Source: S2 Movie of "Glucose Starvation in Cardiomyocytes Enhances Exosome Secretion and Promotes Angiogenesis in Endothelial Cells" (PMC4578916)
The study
The authors culture cardiac muscle cells with or without glucose, collect the exosomes (small secreted membrane vesicles) they release, and test whether these affect endothelial cells.

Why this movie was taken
It is the glucose-starved (+St) condition of a live co-culture; a companion movie shows the glucose-replete condition. H9C2 rat cardiac cells carry CD63-GFP (green), a lentiviral tag for an exosome marker, and were cultured beforehand for 24 h in glucose-free, serum-free medium. Endothelial cells grown from the aorta of newborn β-actin-DsRed mice express DsRed (red). The two were mixed at 1:1. Single panel: green and red over a grey image of the cells; yellow is where green and red overlap. Confocal time-lapse, 63x objective, 37°C. The methods give an interval of 1 min 30 s for 1 h, which fits the file's 40 frames, but no clock or scale bar is printed.

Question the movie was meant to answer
Where is the CD63-GFP signal in the co-culture under glucose starvation, and how does it behave over time relative to the green-labelled and red cells?

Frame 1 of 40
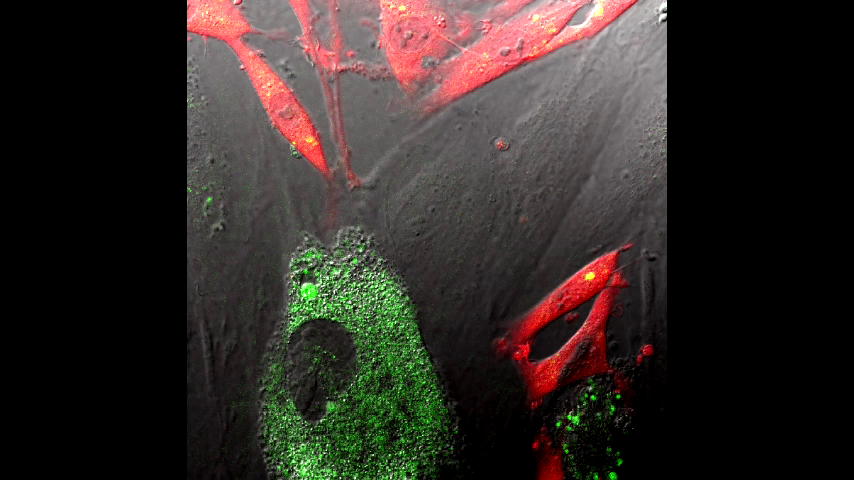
CD63 is a tetraspanin that sits in the membranes of late endosomes and multivesicular bodies. When such a body fuses with the plasma membrane, its internal vesicles leave as exosomes, which a neighbour can bind or engulf. CD63-GFP therefore marks the whole endosome-to-exosome route, and its signal alone does not prove secretion. The experiment asks whether starved H9C2 cells pass this membrane to DsRed endothelial cells, whose labelled cytoplasm makes them identifiable as recipients.

One large H9C2 cell is packed with fine CD63-GFP grains that spare most of the nucleus, plus one much larger labelled body near its blunt, ruffled end, probably an enlarged endosome or lysosome. A second, darker cell touching the endothelial pair holds fewer, larger, separate compartments, so the donors differ in expression or endosomal state. Thin, almost unlabelled cells spread between them.

The spindle-shaped endothelial cells already contain compact spots where the GFP and DsRed channels overlap, including a bright one in the upper cell of the pair. These fit CD63-GFP membrane taken up before filming and gathered in endosomes, but green-emitting forms of DsRed (PMC2678115), lysosomal autofluorescence or vesicles lying on top could look alike. A small cluster of refractile granules with weak green signal also clings to the outside of one spindle cell, perhaps deposited donor material or debris. A single frame shows neither release nor uptake, nor what starvation contributes.

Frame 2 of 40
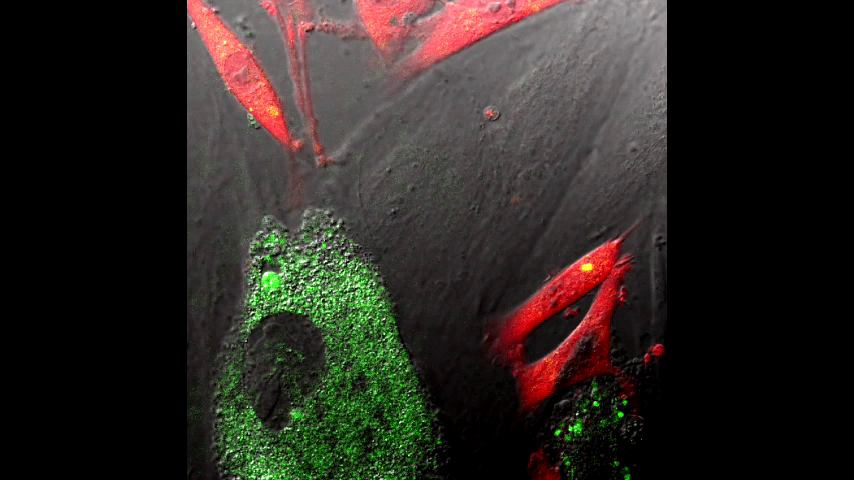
Little CD63-GFP has been redistributed in this interval. The large H9C2 cell seems displaced and enlarged, but the whole field expands outward together, so this is mostly a change of view rather than migration or swelling. Its dense grains and the large labelled body beside an unlabelled vacuole keep their arrangement. In the second donor, most of the larger compartments can still be matched, with at most small local shifts.

The endothelial pair does change shape. The upper cell's broad tip has narrowed, leaving a thin spike, and its neighbour now bears a fringe of fine projections. This is probably actin-driven edge remodelling, with the spikes either retraction fibres or filopodia.

The bright overlap spot stays within the upper cell, which fits a stable internal compartment better than a vesicle drifting across it, though signal above or below is not excluded. No donor compartment visibly leaves or enters a DsRed cell, so there is still no direct evidence of transfer.

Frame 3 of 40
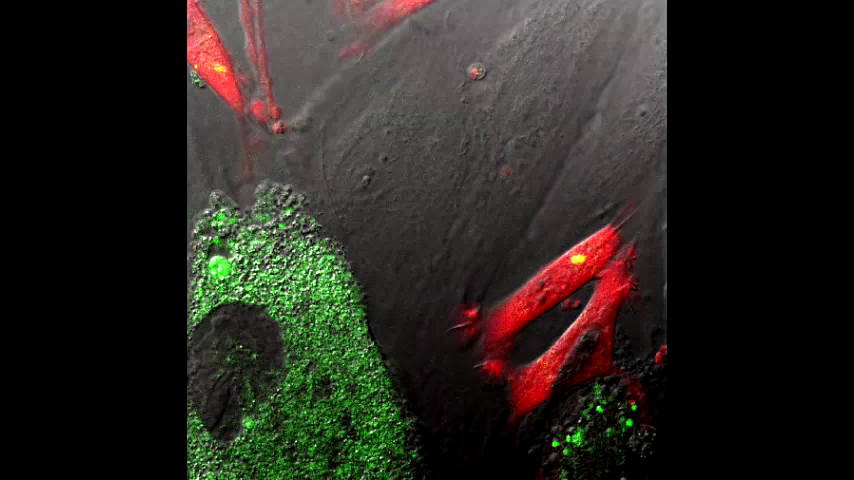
The endothelial cells keep remodelling their ends faster than CD63-GFP is redistributed. The end of the upper cell of the pair nearest the large H9C2 cell, a soft smear before, now has small DsRed-filled protrusions with dark spikes, and its opposite tip has two thin spikes instead of one. This fits actin-driven probing or retraction fibres, though a slight focus change could have sharpened them. Where the spindle-shaped cell meets a thin neighbouring process, a rounded DsRed swelling has become more prominent, probably a bleb or small protrusion.

The donors' compartments largely hold their pattern. The large H9C2 cell's apparent growth again matches the expanding, drifting view; its mottled large body and adjoining vacuole are the same, and much of the grain pattern can be matched, though not every grain.

The overlap spot stays inside the upper endothelial cell but now looks lobed, perhaps several clustered endosomes rather than one. The spindle cell's spots also persist. These signals therefore predate the interval, and no CD63-GFP is seen crossing between cells.

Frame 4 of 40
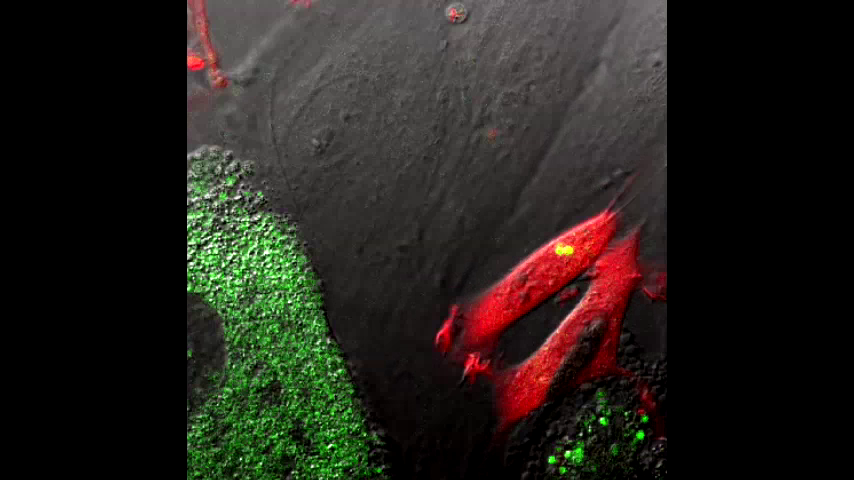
The overlap signal in the upper endothelial cell now resolves into two rounded bodies touching each other, strengthening the idea of clustered endosomes or lysosomes. They could be docked, fusing or separating, but frame 3 already showed lobes, so a sharper, more magnified view may be all that changed. They keep their place in the cell, and their signal still does not prove CD63-GFP uptake.

The endothelial edges remain the most active part. The protrusions nearest the large H9C2 cell have become sharper, one elongated and the other branched. The neighbour's fringed end is now a smoother, pointed sheet, with a faint DsRed-filled process beside it. Actin-driven spreading and retraction probably explain this, with some contribution from focus.

The second donor's compartments keep their arrangement apart from the continuing expansion of the view. That expansion has carried the spindle cell and the large donor's big labelled body out of sight, so their fate cannot be followed here. No CD63-GFP is seen passing between cells.

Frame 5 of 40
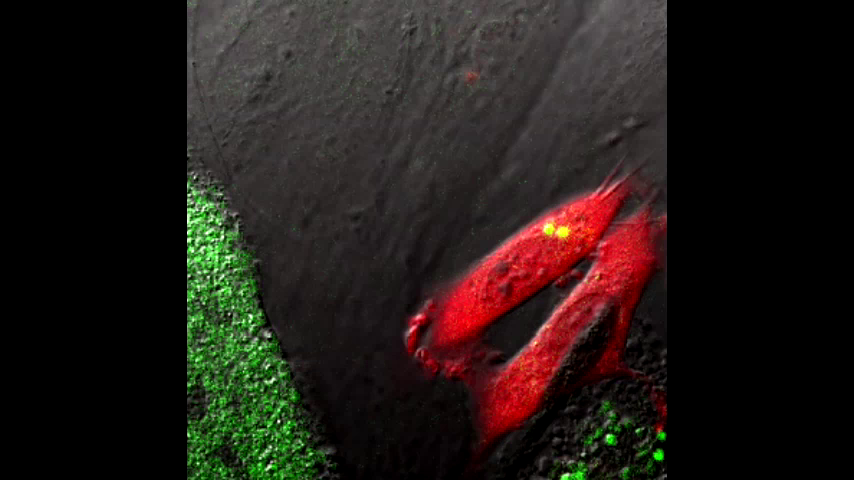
The endothelial pair again remodels its edges while the two overlap bodies in the upper cell become separately visible: they touched before, and now a narrow gap of DsRed cytoplasm lies between them. The view enlarged by about a quarter in this interval, which accounts for much of the wider spacing; beyond that the bodies moved apart by only about a fifth. The clear gap still favours two independent compartments over one body, probably endosomes or lysosomes, and any real shift could come from microtubule motors, cytoplasmic flow or focus. Their movement does not show where their signal came from.

At the end facing the large H9C2 cell, the elongated and branched protrusions have given way to a beaded, curved DsRed rim, probably ruffles or small blebs. The opposite tip bears clearer spikes, and the neighbour's pointed end is broader with fine projections.

Visible CD63-GFP compartments in the second donor keep their arrangement. Faint specks in the neighbour cannot be counted as arriving vesicles, because similar specks also appear outside it.

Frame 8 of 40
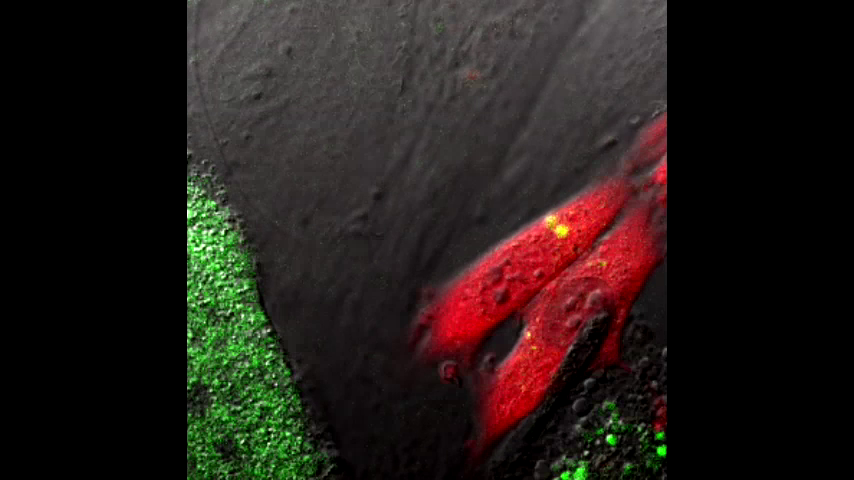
The endothelial pair spreads at both ends over about 4.5 minutes. The lower cell widens toward its partner and closes most of the gap between them, leaving a small opening near the end facing the large H9C2 cell. Its nucleus changes from a narrow, partly hidden oval to a broad disc with clear nucleoli, and the dark slit beside it shrinks, so the cell body is probably widening and flattening through actin-driven protrusion. At the far end, the upper cell's spikes give way to a faint DsRed-filled sheet that advances and lengthens the tip, with a small ruffle beside it that comes and goes. The view is now steady, so magnification cannot explain this, though focus may sharpen the nucleus. Close apposition does not show that a junction has formed.

The upper cell's beaded rim facing the donor breaks down to a ring-like ruffle or bleb.

Its two overlap bodies pivot at almost constant spacing while the outer one dims and blurs, so they did not keep separating. Small overlap spots around the lower cell's nucleus become clearer, but faint counterparts were already there, which favours endosomes or lysosomes coming into focus over new CD63-GFP uptake. The donors' larger compartments largely hold their pattern.

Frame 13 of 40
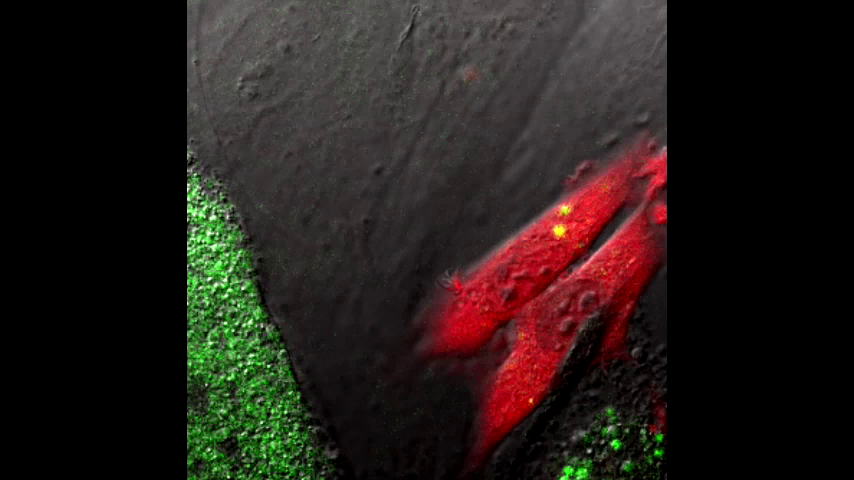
The endothelial pair rearranges its contact over these 7.5 minutes. The opening near the large H9C2 cell fills to a small notch, probably by a thin protruding sheet, while a narrow cleft opens and lengthens between the cells toward their opposite ends. Their close apposition at frame 8 was therefore at least partly unstable there, as expected if actin-driven protrusion and retraction outpace the formation of strong junctions.

The upper cell also throws out short-lived protrusions along its free edge. One starts as a thin curl, widens into a DsRed-filled ruffle and shrinks within a few minutes; another is still present near the end facing the donor.

The two overlap bodies pivot and separate, nearly doubling their spacing before drawing slightly closer. This further supports independent endosomes or lysosomes, slowly moved by motors or cytoplasmic flow. The large donor's total CD63-GFP stays steady, but few of its grains can still be matched to their earlier places, so small compartments probably keep moving, in and out of focus too, within an unchanged cell-wide distribution. The second donor's larger compartments move less. No transfer is visible.

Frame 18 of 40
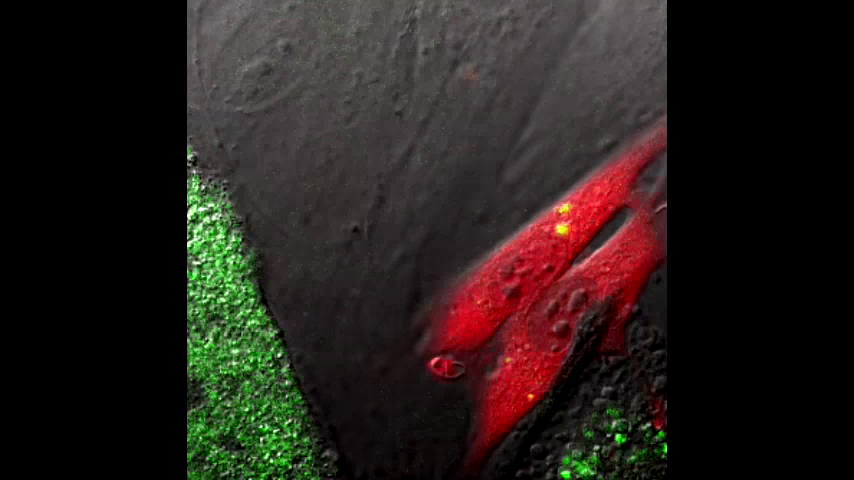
The endothelial pair consolidates its contact at the end away from the large H9C2 cell. The upper cell's tip there lengthens into a smooth, DsRed-filled taper, and ruffling material between the cells gives way to a narrow bridge. The long cleft widens into a lens-shaped gap closed at both ends, with a second opening beyond the bridge. Actin-driven spreading, with tension pulling the edges between attachments, would explain this, though a bridge is not proof of a junction.

At the opposite end, short-lived ruffles come and go, and the notch reopens before a faint sheet covers it again. Curved folds there become a DsRed-edged ring, probably a circular ruffle, a bleb or a macropinocytic cup. No CD63-GFP is evident in it, and engulfment is not shown.

The two overlap bodies pivot slightly but keep nearly the same spacing, so their separation has stalled. Rounded, unlabelled bodies become clearer at the second donor's edge, perhaps vacuoles or blebs, while its larger CD63-GFP compartments largely keep their arrangement. The large donor's fine grains go on shuffling around a steady total, and no transfer is visible.

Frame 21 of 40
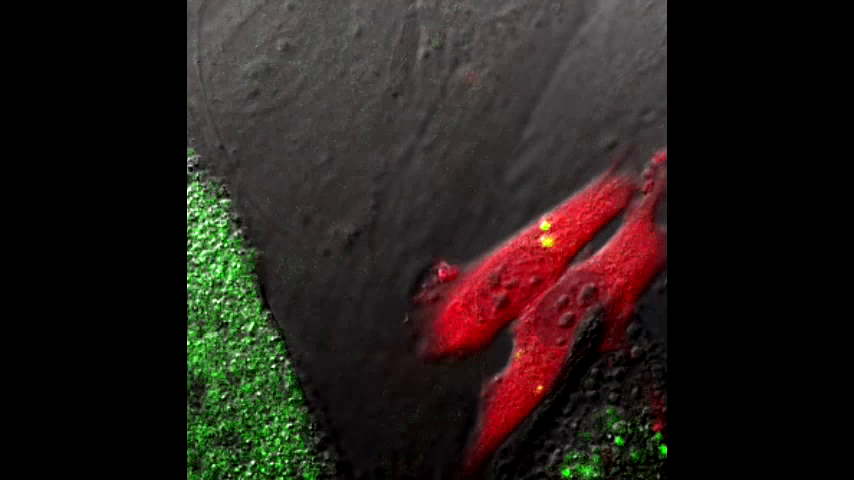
The endothelial pair gives up the contact it seemed to be consolidating at frame 18. The upper cell's long taper pulls back over about 3 minutes, leaving a blunt end and a thin trailing strand. Its nucleus shifts toward the large H9C2 cell, but its ruffling end there hardly advances, so the cell mainly shortens, as expected from actomyosin contraction after adhesions release. The lower cell's nucleus and spots shift the opposite way and its far arm ends in beaded DsRed folds, so the two cells slide past each other. The sheet over the notch also withdraws, leaving a rounded bay.

The ring-shaped ruffle collapses, while a new fold on the upper cell's free side fills with DsRed and shrinks within minutes. No overlap signal appears there, so membrane ruffling brings no visible CD63-GFP uptake.

The two overlap bodies travel with the retracting cytoplasm, further than the nucleus, and draw about a fifth closer together. This supports their being inside the cell. The donors' CD63-GFP pattern largely holds.

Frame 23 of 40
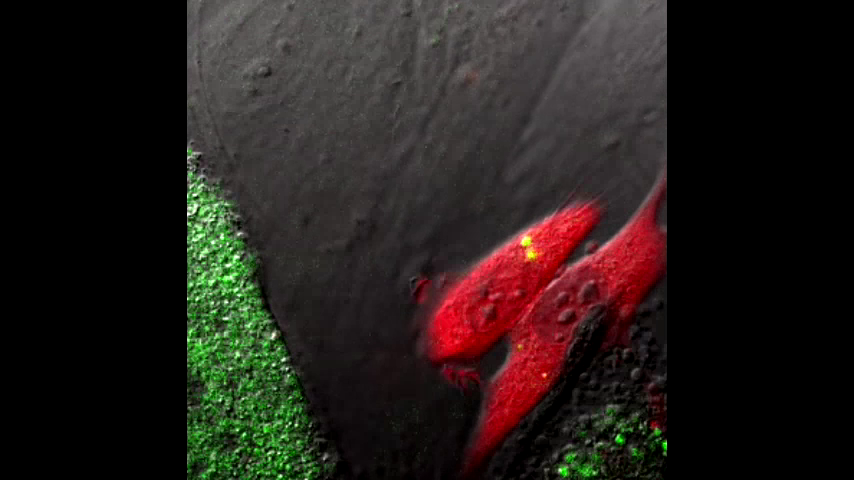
The upper endothelial cell keeps shortening toward the large H9C2 cell. Its nucleus and two overlap bodies move first while the far tip barely yields; over the last 1.5 minutes the tip jerks back, leaving fine spikes behind. This sequence fits contraction building tension until adhesions at that end let go, making the spikes probable retraction fibres. The front becomes rounder with little net advance. Its older ruffle dwindles as a new DsRed-filled fold appears at the mouth of the bay between the cells.

The lower cell's nucleus hardly moves now, so the continuing slide is mainly the upper cell's. The lower cell's beaded far-arm folds disappear, and small blebs appear along its edge beside the cleft, which is now open at its far end. The cells still touch beside their nuclei.

The overlap bodies draw closer, then regain their spacing, so frame 21's approach was not a step toward fusion. Donor CD63-GFP keeps its pattern, with no visible transfer.

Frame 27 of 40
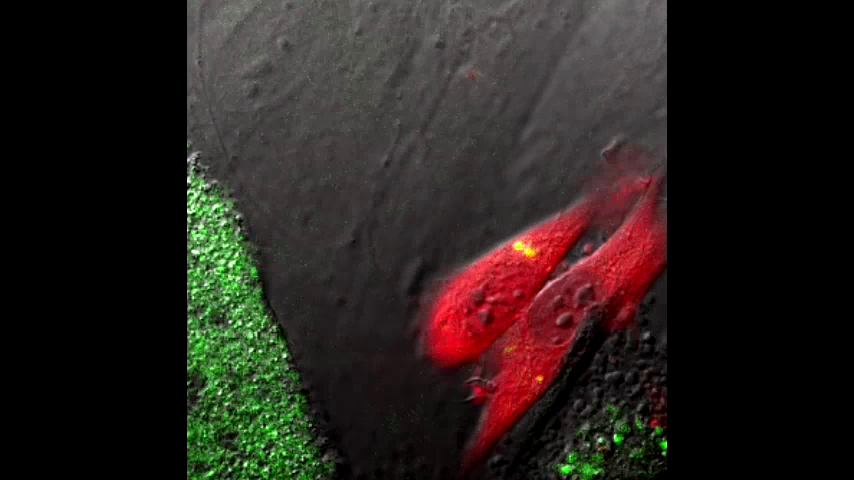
The upper endothelial cell reverses from retraction to re-spreading. Its far end first narrows further, leaving fine spikes; within the last 3 minutes it sends out a faint DsRed-filled sheet that reaches the lower cell's arm and closes off the cleft again. Local actin assembly and new adhesion probably now outweigh contraction there, though overlap does not prove a junction. On its free side, large curled ruffles peak and disappear within a few minutes, with no overlap signal appearing in them.

The bay between the cells fills early and stays mostly covered, with folded membrane at its outer edge. The lower cell probably contributes, because its nearest overlap spot shifts to the former bay edge, further than its nucleus.

The two overlap bodies move slightly toward the large H9C2 cell, pivot, and touch or nearly touch, but remain two lobes, so fusion is not shown. The lower cell's spots brighten modestly, but were already present, so focus could explain this. Both donors keep their cell-wide CD63-GFP distribution, with no visible transfer.

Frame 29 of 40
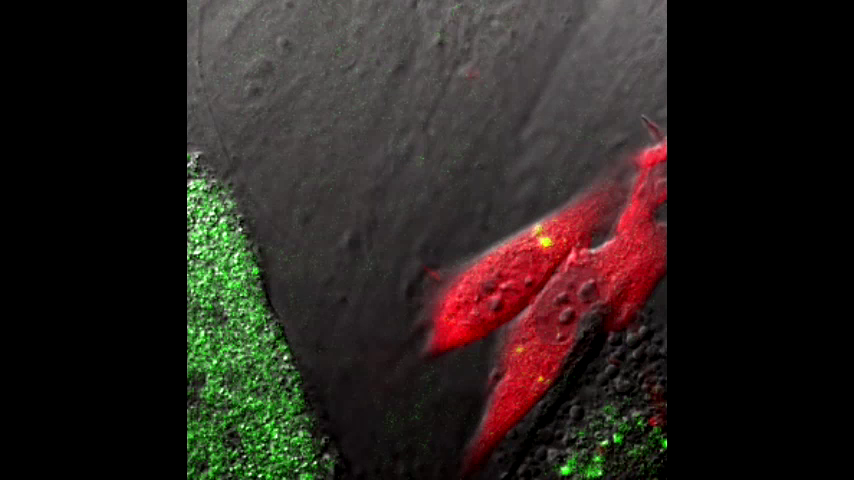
The upper endothelial cell reverses direction. Its nucleus moves back from the large H9C2 cell and its overlap bodies move somewhat further, while DsRed-rich cytoplasm fills the far end, so the re-spreading seen at frame 27 now seems to draw the cell's contents along. Its donor-facing end thins from a rounded front to a point, probably because adhesion there holds as the body pulls away.

The lower cell's far arm extends and thickens behind a ruffled tip, next to the upper cell's faint sheet. Beside the nuclei the cleft shrinks to a small opening with a DsRed-filled ruffle, whereas the bay toward the donor reopens, so contact shifts along the pair.

The two overlap bodies pivot and separate slightly after near-contact, again without fusing; the outer one dims, perhaps by leaving focus. Faint green specks appear inside and outside the cells, mostly noise. They are denser in one patch between the large donor and the pair, where a weakly labelled thin cell or deposited material cannot be excluded; none is seen to move into an endothelial cell. Donor CD63-GFP keeps its overall distribution.

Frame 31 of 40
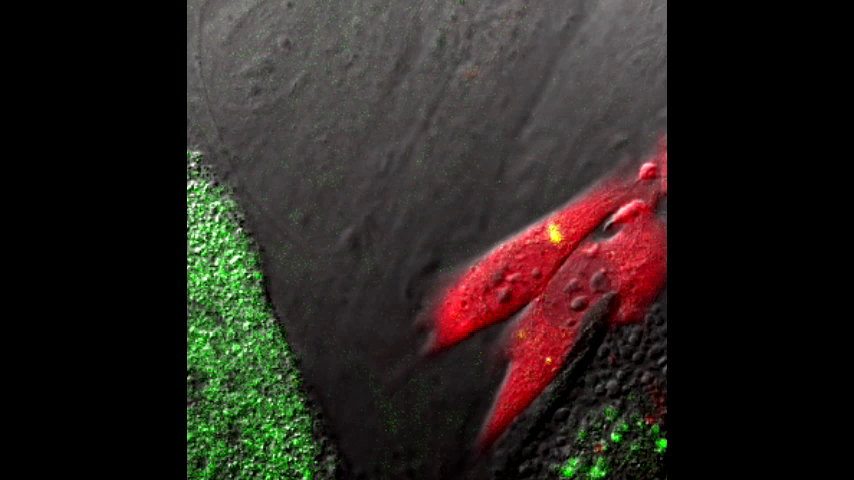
Both endothelial cells now shift away from the large H9C2 cell while the donors stay in place, so this is cell movement. The lower cell's nucleus and overlap spots move together, and its tapered tail, nearly still at first, pulls in within the last 1.5 minutes. This fits contraction against a rear adhesion that then gives way. The upper cell's donor-facing point holds while its nucleus and cytoplasm move toward the filling far end, so that cell elongates.

The lower cell's thick far arm thins, then gives way to a DsRed-filled ruffle curling over the cleft, a rounded bleb and a faint sheet; actin rearrangement and cytoplasmic flow probably drive this. The cleft narrows, but no junction is shown.

The two overlap bodies merge optically, then form an elongated signal. The outer one is bright again, which supports frame 29's focus explanation; they may be touching, stacked or fusing. In the second donor, a small spot in the DsRed channel, only faint before, about doubles in brightness beside the CD63-GFP compartments. It could be an endothelial fragment engulfed by or lying on the donor, or autofluorescence coming into focus. Donor CD63-GFP largely keeps its distribution, with no visible transfer to the endothelial cells.

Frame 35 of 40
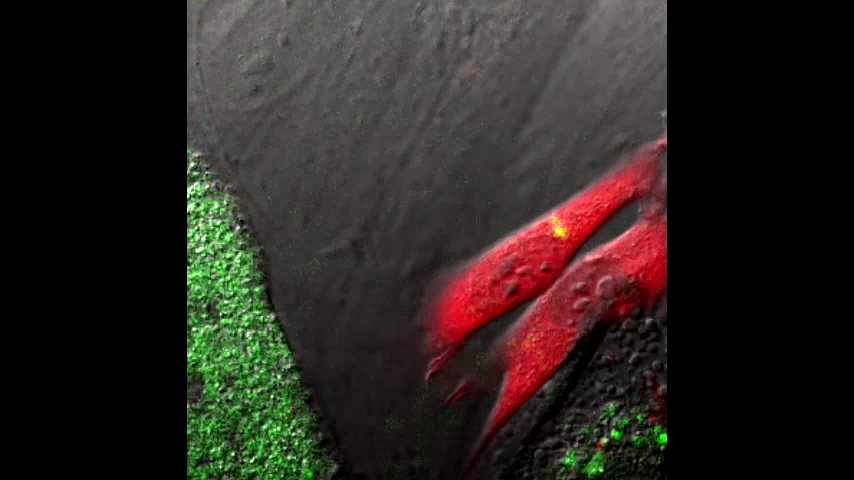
The endothelial pair replaces ruffling with smooth, apparently tensioned edges along the cleft. The curled ruffle there breaks into small DsRed-filled beads that shrink away over about 4.5 minutes. The cleft then widens into a lens-shaped gap, held by contact beside the nuclei and by a faint sheet at its far end. Concave edges between two attachments fit actomyosin tension, but still do not prove a junction.

Activity moves to the donor-facing bay. A faint sheet, probably from the lower cell, spreads across it, and two DsRed-edged folds appear at its front within the last 1.5 minutes. The lower cell's tail lengthens again, so its earlier pull-in was temporary. The upper cell's nucleus creeps away from the large H9C2 cell as its point rounds off.

The overlap bodies resolve into two lobes again within 1.5 minutes, so their merging at frame 31 was probably stacking rather than fusion; the outer lobe then stays weaker and more diffuse than the inner one. The lower cell's brightest spot vanishes in the last frame, perhaps by leaving focus. The DsRed-channel spot in the second donor persists and moves with nearby compartments. Donor CD63-GFP keeps its overall distribution, with none seen in the new folds.

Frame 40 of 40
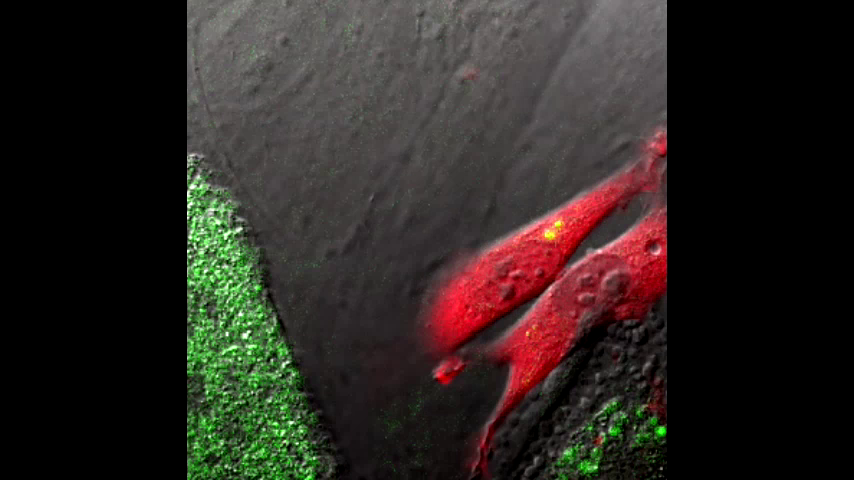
The endothelial pair keeps cycling its edges while its overlap bodies stay in the same region of the upper cell. The two bay-front folds curl into a hook and fade within about 3 minutes. A faint sheet then spreads from the upper cell's donor-facing end and, 1.5 minutes later, a compact DsRed-filled fold stands there. The lower cell's tail thickens into a bent ruffle, and the upper cell's far end narrows to a beaded tip as the cleft lengthens. The nuclei drift slightly in opposite directions, so the cells may be sliding again.

A round, DsRed-excluding vacuole comes into view in the lower cell's far arm, possibly a macropinosome formed by ruffling, but it shows no green signal, and it entered from outside the visible part of the cell, so its formation is not seen.

The outer overlap body almost fades for several minutes, then sharpens near the same place, and the pair ends as two distinct lobes, which favours focus change over fusion. Small spots near the lower cell's nucleus become clearer again, but its brightest spot does not return, so its loss at frame 35 stays unexplained. The DsRed-channel spot persists in the second donor. Over the hour most CD63-GFP remains in the donors, and the upper cell's overlap bodies predate filming, so this movie shows persistence, not transfer, and alone cannot show what starvation contributes.

